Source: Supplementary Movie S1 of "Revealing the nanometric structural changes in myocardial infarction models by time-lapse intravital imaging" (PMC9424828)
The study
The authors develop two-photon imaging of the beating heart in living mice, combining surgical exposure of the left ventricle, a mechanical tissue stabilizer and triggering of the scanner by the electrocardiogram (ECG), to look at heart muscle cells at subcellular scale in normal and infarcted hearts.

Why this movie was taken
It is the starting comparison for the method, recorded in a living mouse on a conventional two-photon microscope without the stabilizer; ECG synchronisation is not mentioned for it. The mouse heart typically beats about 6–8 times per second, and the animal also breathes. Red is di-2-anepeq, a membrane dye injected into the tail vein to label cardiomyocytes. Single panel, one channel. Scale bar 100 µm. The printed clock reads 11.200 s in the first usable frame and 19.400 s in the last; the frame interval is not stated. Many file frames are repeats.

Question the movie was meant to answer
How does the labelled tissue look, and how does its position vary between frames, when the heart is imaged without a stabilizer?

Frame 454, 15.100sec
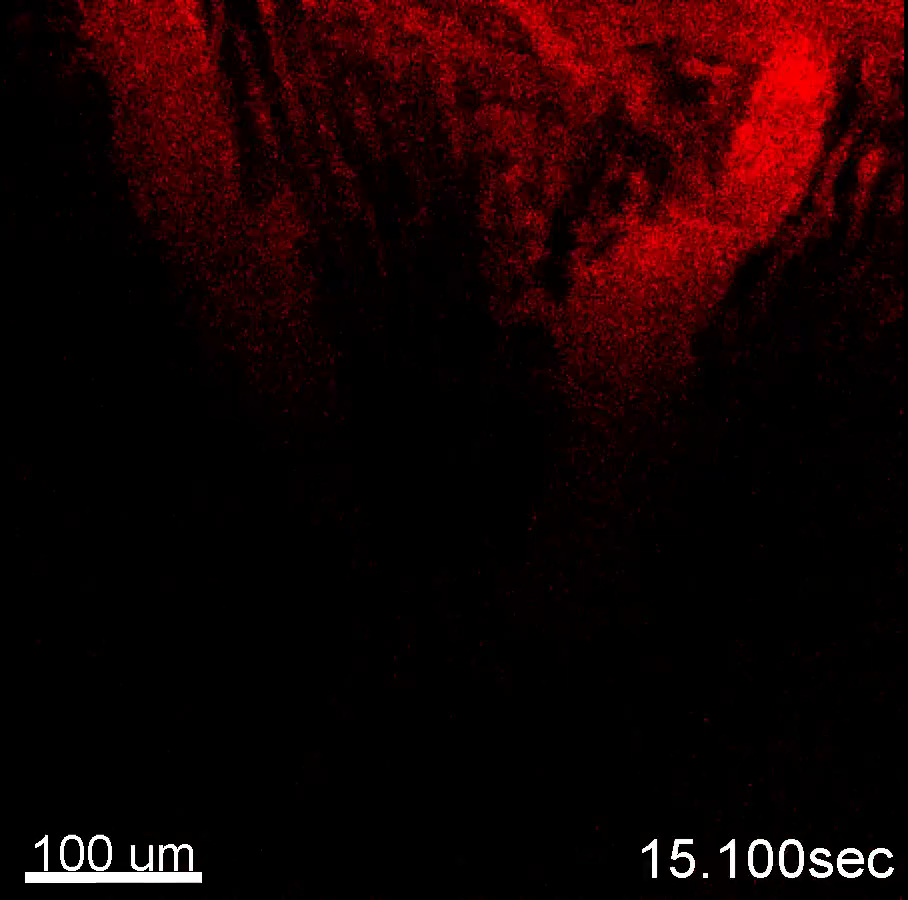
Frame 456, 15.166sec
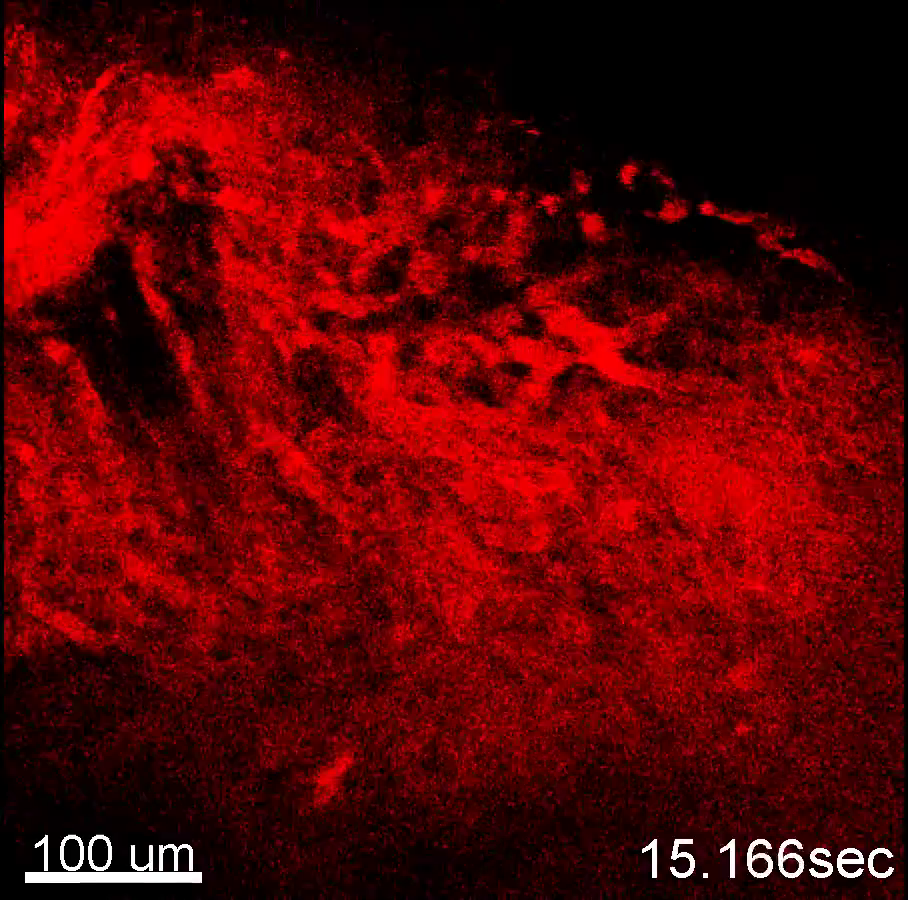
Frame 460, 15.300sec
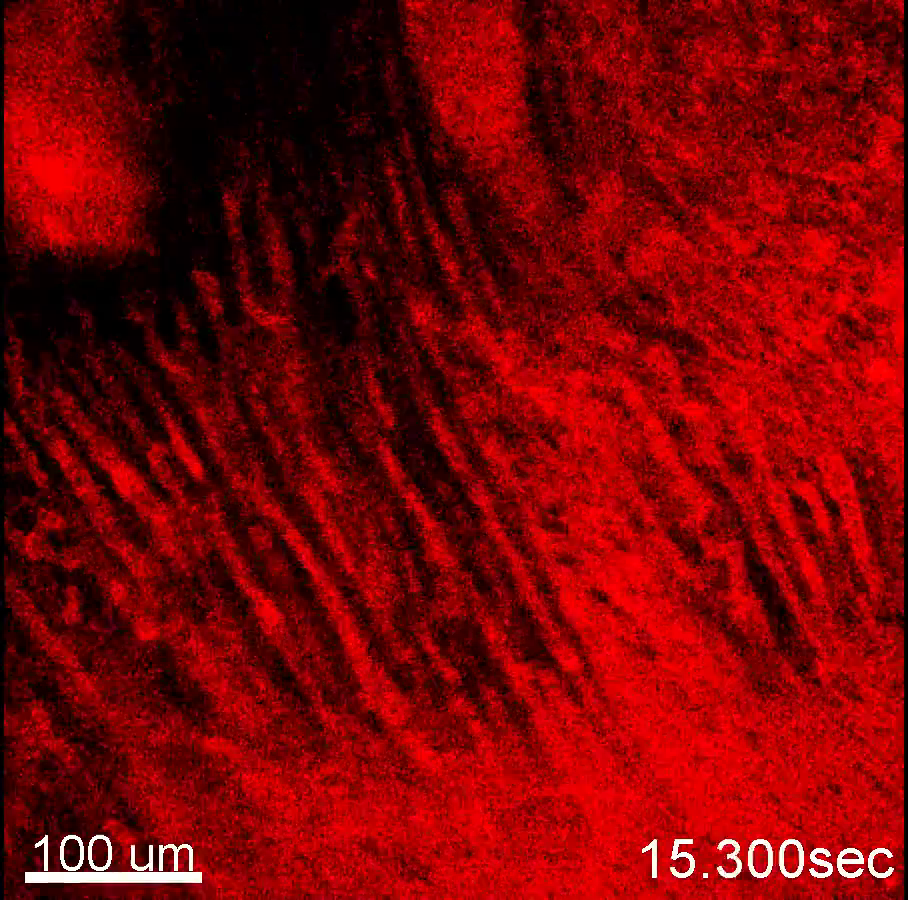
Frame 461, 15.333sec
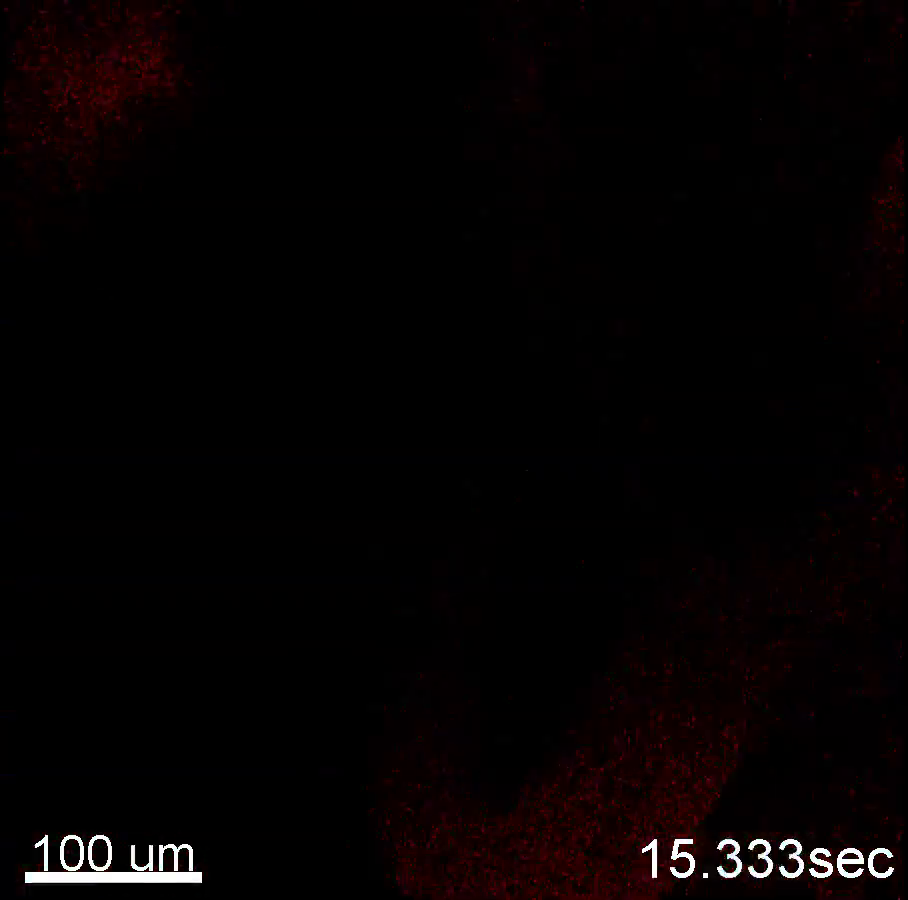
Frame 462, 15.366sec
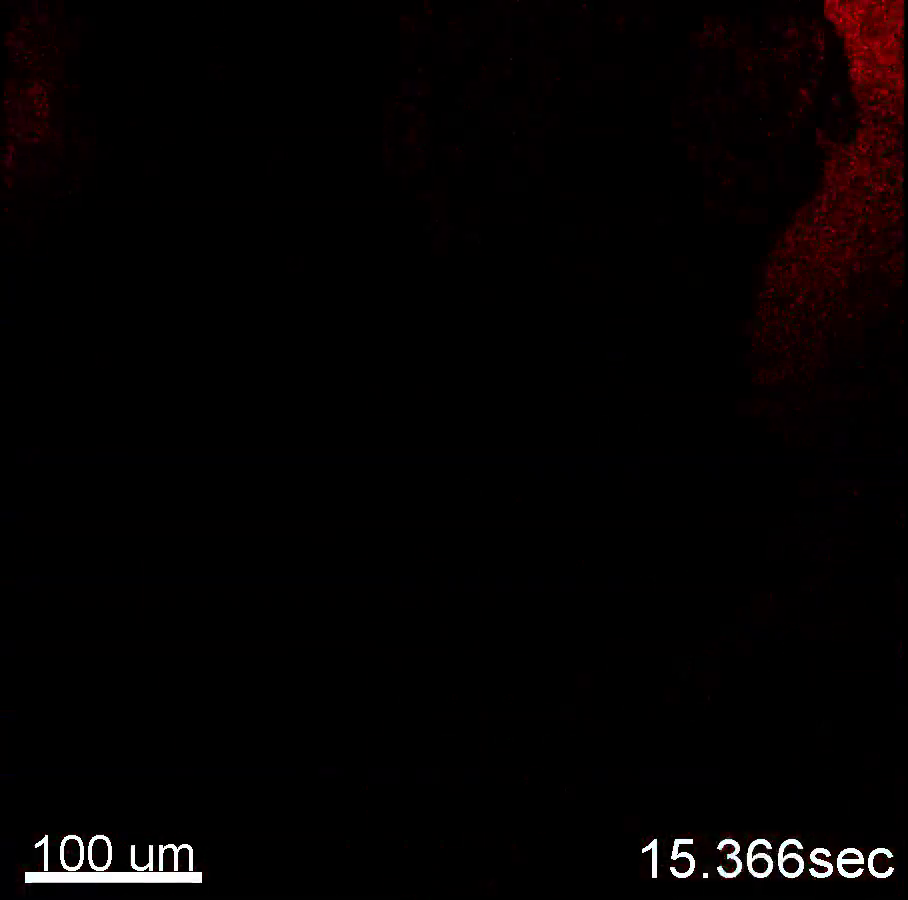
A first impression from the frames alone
Late large excursions seem locked to the quick cycle, about one per three quick cycles, and usually launch from the deep, dark phase. The large excursions were read as breaths independent of the beat. From about 15 s, most start one or two frames after near-darkness: 15.07 to 15.10, 16.80 to 16.87, 17.97 to 18.03 and 19.20 to 19.23 s. Three near-losses separate the excursions of 15.1 and 16.0 s (about 15.35, 15.65, 15.90), of 16.87 and 18.03 s (17.20, 17.58, 17.96), and roughly those of 18.03 and 19.23 s. When the quick cycle lengthens from about 0.3 to 0.4 s, the excursion interval lengthens from about 0.9 to 1.2 s. Independent clocks would not be expected to keep this phase. Cardiorespiratory coupling or a periodic stronger contraction would fit. The sample is small, and 16.0–16.9 s with its long pause breaks the pattern.

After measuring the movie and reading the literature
Heart lurches keep no fixed beat ratio
In one 20-second movie of one mouse heart, large breathing-like lurches came about every 0.8 seconds for the first 17 seconds even after the beat had slowed to less than half its rate, so "one lurch per three beats" (3 of 22 intervals) is only a ratio reached near the end.

What cannot be tested comes first. There is no ECG or airway trace for this movie, and no second unstabilised movie, so neither the source of the lurches nor the true cardiac phase is known. The result is for one animal and 23 excursions.

The first reader worked from the end of a 20-second record. Frames 1-336 are usable and hold about thirteen more excursions. I reduced each frame to one depth-like coordinate, in which beats are a regular oscillation and excursions rise far above it.

The sightings are right. All four launches he timed start from near-darkness, and the near-losses between them are there. The lock is not. At the start the wall oscillates about 7.1 times a second, and excursions come every 24.4 ± 2.8 frames, 0.8 s, or 5.7 beats. Around frames 420-445 the beat period lengthens to roughly 9-14 frames. Of the five intervals that follow, three keep the old 22-26 frames and two lengthen to 35 and 38. Only 3 of all 22 intervals hold about three beats; the first 17 hold 4.5-7.0. The log-log slope of interval on beat period is 0.00 ± 0.09 over the first 20 and 0.17 ± 0.08 over all 22, where a fixed ratio needs 1. The second value leans away from zero, because of the final two intervals.

Does an excursion prefer the dark phase? Part of that is how it is seen: a displacement added to a beat first shows on the bright upstroke, so a trough precedes it. Simulated independent breaths passed through a threshold are as concentrated as the real early ones (p = 0.22 and 0.80). Late, 4 of 6 start in the deepest 15%, against 36% expected (p = 0.13). Two results go the other way: 6 of 6 start in the lower 40% (p about 0.03 with an estimated null), and an additive fit finds early onsets clustered, though near the bright phase and with unclustered midpoints. Weak coupling therefore remains possible.

The plainest account is two superposed rhythms with no fixed ratio. The authors' caption names heartbeat and breathing, and separable cardiac and respiratory motion is established in similar imaging (PMC6079295). Breathing remains an inference: 72 per minute is not the 120 quoted for surgery. Cardioventilatory coupling is known in rats and is analysed over about 200 breaths (PMC10423997).

The marked slowing of the beat within seconds is seen; its cause is untested. Other movies cannot test the lock.

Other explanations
1. Fixed 3:1 coupling, or a periodic stronger contraction. For: 3 of the last 5 intervals hold about three beats. Against: 3 of 22 overall; 5.7 beats early; slope far from 1. About 3%.
2. Weak cardioventilatory coupling, breath onset at a preferred delay after a beat with a varying number of beats. For: 6 of 6 late launches in the lower 40% of depth, 4 of 6 in the lowest 15%; early additive-fit R = 0.63. Against: p = 0.13 late by the simulated criterion, threshold null p = 0.22 and 0.80 early, unclustered midpoints, early cluster at a different phase. About 15%; not excluded.
3. Common cause: a depressed or failing animal slows both heart and breathing at the end. For: the last two intervals lengthen while the beat is slow. Against: the beat slows about 3 s before any interval lengthens; two intervals only. About 50% for the final 2.5 s; compatible with the best explanation.
4. The dark frames before a late excursion belong to the breath, not the beat. For: about 9 dark frames precede the last launch. Against: early troughs fall on the regular beat series. Untested late; about 20%.
5. Playback or frame-rate artefact. Against: the printed clock advances evenly in the frames viewed, and the beat slows while the excursion interval does not. Under 3%.

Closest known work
Nearest, opened (passages): PMC6079295, two-photon at 30 frames/s in the beating mouse heart with ECG and ventilator pressure. Same: tissue displacement has separable cardiac and respiratory parts. Differs: stabilised, ventilated at a rate chosen to avoid heart-rate harmonics; no test of a lock. Left as new here: only a count of beats per excursion in one unstabilised record.
Opened (passages): PMC4428079, review of cardiac and respiratory motion artefacts and double gating. Same: combined motion. Differs: methods only.
Opened (passages): PMC10423997, cardioventilatory coupling in rats, described as weak and requiring 200 breaths. Same: the hypothesised coupling. Differs: blood pressure and plethysmography, long records.
Seen in search only, not opened: PMC6207786, PMC9952035, PMC2869347.

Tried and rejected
Automatic brightness troughs missed or added beats inside excursions; six beats inside them (231, 300.5, 331.5, 354.5, 382, 401.5) and the late beats were filled in by hand. Spectral windows failed after about frame 350. The additive pulse fit gave onset clustering above its null but widely varying widths and unclustered midpoints; kept as contrary evidence. Excursion 3 has no proper trough by the automatic walk-back. The late null uses assumed pulse heights and rise times, and a crossing level (z = 20) lower than that used to pick the real events; the 15% cut was set after seeing the data. A straight clock through the first 20 onsets leaves about 3 frames of scatter, so the slow rhythm is not a metronome. Registration in other movies was used only for rough timing.

